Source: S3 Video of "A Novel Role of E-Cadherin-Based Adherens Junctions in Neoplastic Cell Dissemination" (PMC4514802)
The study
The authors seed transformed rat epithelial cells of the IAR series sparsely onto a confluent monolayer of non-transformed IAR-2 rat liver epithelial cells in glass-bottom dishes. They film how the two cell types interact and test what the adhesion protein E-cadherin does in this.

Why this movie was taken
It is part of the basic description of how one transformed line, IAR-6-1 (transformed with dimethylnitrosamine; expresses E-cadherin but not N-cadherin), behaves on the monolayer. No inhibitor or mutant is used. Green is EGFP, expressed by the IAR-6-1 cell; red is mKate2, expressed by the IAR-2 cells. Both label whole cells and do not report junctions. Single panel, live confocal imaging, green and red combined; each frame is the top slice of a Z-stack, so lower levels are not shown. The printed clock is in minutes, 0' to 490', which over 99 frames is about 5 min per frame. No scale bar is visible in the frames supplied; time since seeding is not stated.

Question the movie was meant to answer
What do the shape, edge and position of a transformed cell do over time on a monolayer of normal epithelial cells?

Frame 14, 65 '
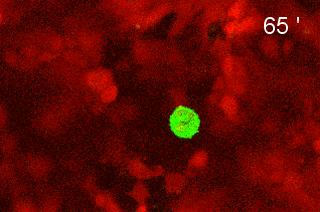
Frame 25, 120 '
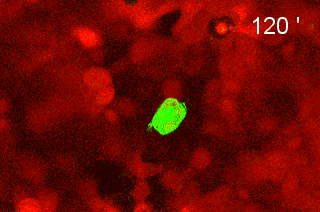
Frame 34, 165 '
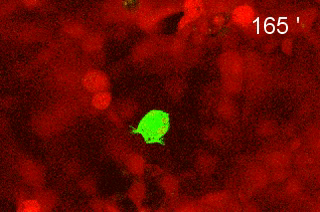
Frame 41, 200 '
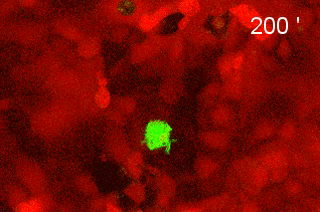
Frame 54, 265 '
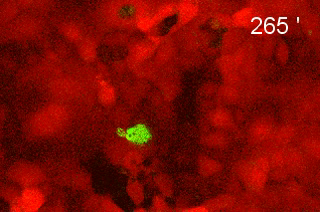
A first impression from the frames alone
Internal patches stay at the eventual rear while protrusions switch sides, suggesting a hidden polarity axis. Seen: by 110' the patches lie on one side of the IAR-6-1 cell, and they stay on roughly that side to 235'. Over this time the front forms opposite them (125-165'), splits, and turns toward the patch-bearing flank (195-200'). Processes then appear at both ends (210-220') before the original front returns (235'). Net travel stays away from the patches. At 195-220' processes even grow beside them, yet the body does not follow. Established: organelle arrangement and the front-rear axis are often coupled in migrating cells. Inference: a slow internal axis (organelles, centrosome, rear contractility) may decide net direction while protrusions fluctuate around it. This could explain why repeated front switching costs the cell so little ground. One cell and few patches, so chance or passive trailing of heavy organelles is possible.

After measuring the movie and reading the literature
Red spots in migrating cell predict no direction
In the one filmed transformed cell that could be measured, a few red-glowing internal spots shift around inside the cell instead of marking a fixed rear, and their position did not predict where the cell would go better than chance.

The claim is that red-tinged patches inside the crawling IAR-6-1 cell mark a stable rear, a hidden axis around which protrusions fluctuate. The decisive tests, marked organelles and many cells, cannot be run here. The test that can, in one cell, went against it.

The patches are real. They are 1.5-1.9 times as red as the rest of the cell, are poorer in green in 25 of 25 measurable frames of the window, and travel with the cell. They are not bleed-through, because the bright green centre is the least red. Their identity is unknown. Similar bodies are clear in 1 of 4 other red/green movies, S4 (also visible in Fig 3C).

The fixed rear position is not real. At 110-140', when the lower-left front forms, patches lie on both flanks. The main patch moves from 214-230 deg at 60-85' to 278 at 110' and 331 at 155', while leftward travel is already under way by 70-90'. It was rearward of the next 20 min of travel in 10 of 25 frames: 2/8, then 0/9, then 8/8 across three stretches. Counting all patches gives 16 of 26, which favours the reader, but patch position is no more rearward than time-shifted pairings.

Over the window the cell moved 31 px, about 12 um. Motion summed along the main patch was -0.4 px; along current protrusions it was +29.5 px. The protrusion link also lies within its shift-null range and fails in the first 110', so this cell cannot show that protrusions steer. The reader is right that at 195-220' processes grow beside the patches and the body leaves the other way. At 165-190', however, it moved 4.7 px toward the main patch. That leaves one resumption of direction, one event.

Why the patches shift is untested. I expected passive turning with the cell, but the dark-red centre moved round the opposite way, so turning is not supported; that measure is weak. Transport, or different bodies entering the single top slice, remain open.

An axis that follows protrusion and later stabilises direction is not excluded. In RPE1 cells trafficking follows protrusions by about 20 min and the Nucleus-Golgi axis is not instructive; in Dictyostelium the centrosome reorients after a new pseudopod. This movie adds nothing established to that.

The paper plots the track and describes uneven bursts, but I found no mention of the patches or an internal axis.

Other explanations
1) Fixed internal axis sets net direction: about 5%. For: 155-220' steadiness, 195-235' travel. Against: patch shift, 0/9 rearward frames at 150-190', shift controls.
2) Axis that follows protrusion and then stabilises direction: about 15%. For: patches become rearward only after leftward travel (148-156 deg) is under way at 70-90', when the main patch is still at 214-230 deg; order known in RPE1. Against: no marker, one resumption, protrusion link within its null range; in frames 1-22 the protrusion measure even points away from later motion (-0.55 at 20-30 min).
3) Passive carrying as the cell turns: possible, but the dark-centre measure goes against it.
4) Red sheet seen through or beside the cell: about 3% before frame 48, likely after frame 54.
5) Nature of patches: swallowed mKate2 material or autofluorescent bodies cannot be separated; no control without mKate2 cells.

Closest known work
PMC8963884 (opened at passages; RPE1 cells) is nearest: Nucleus-Golgi axis aligns with migration, protrusions precede trafficking by 19 +/- 11 min, neither axis appears instructive. Same question with markers and many cells; here unidentified bodies in one cell and no shown alignment. 
PMC9179490 (opened at passages; Dictyostelium): centrosome behind the nucleus in directed movement, reoriented after a new pseudopod; cites work that it does not determine direction. Different organism and marker.
PMC6695441 (abstract only): phagocytosis by ordinary tissue cells; bears only on where red bodies might come from.
Left as new: nothing established.

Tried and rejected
Lagged cosines, frames 23-48: patch offset -0.08 to -0.31 at -40 to +40 min, weakly rearward but no clear lead; protrusion 0.62 at zero lag. Frames 1-22 reverse: patch offset points toward later motion (0.47-0.49 at 20-40 min), protrusion away from it (-0.47 to -0.55). Main patch at 20-min lead: cosine 0.00, higher than 96% of shifts, so if anything less rearward than chance. First protrusion measure replaced after overlay checks. Tracking after frame 48 rejected. My own earlier idea of passive turning was tested with the dark-centre direction and not supported. S4 direction test rejected: registration wandered up to 28 px and the patch angle flipped when a new body came into view.

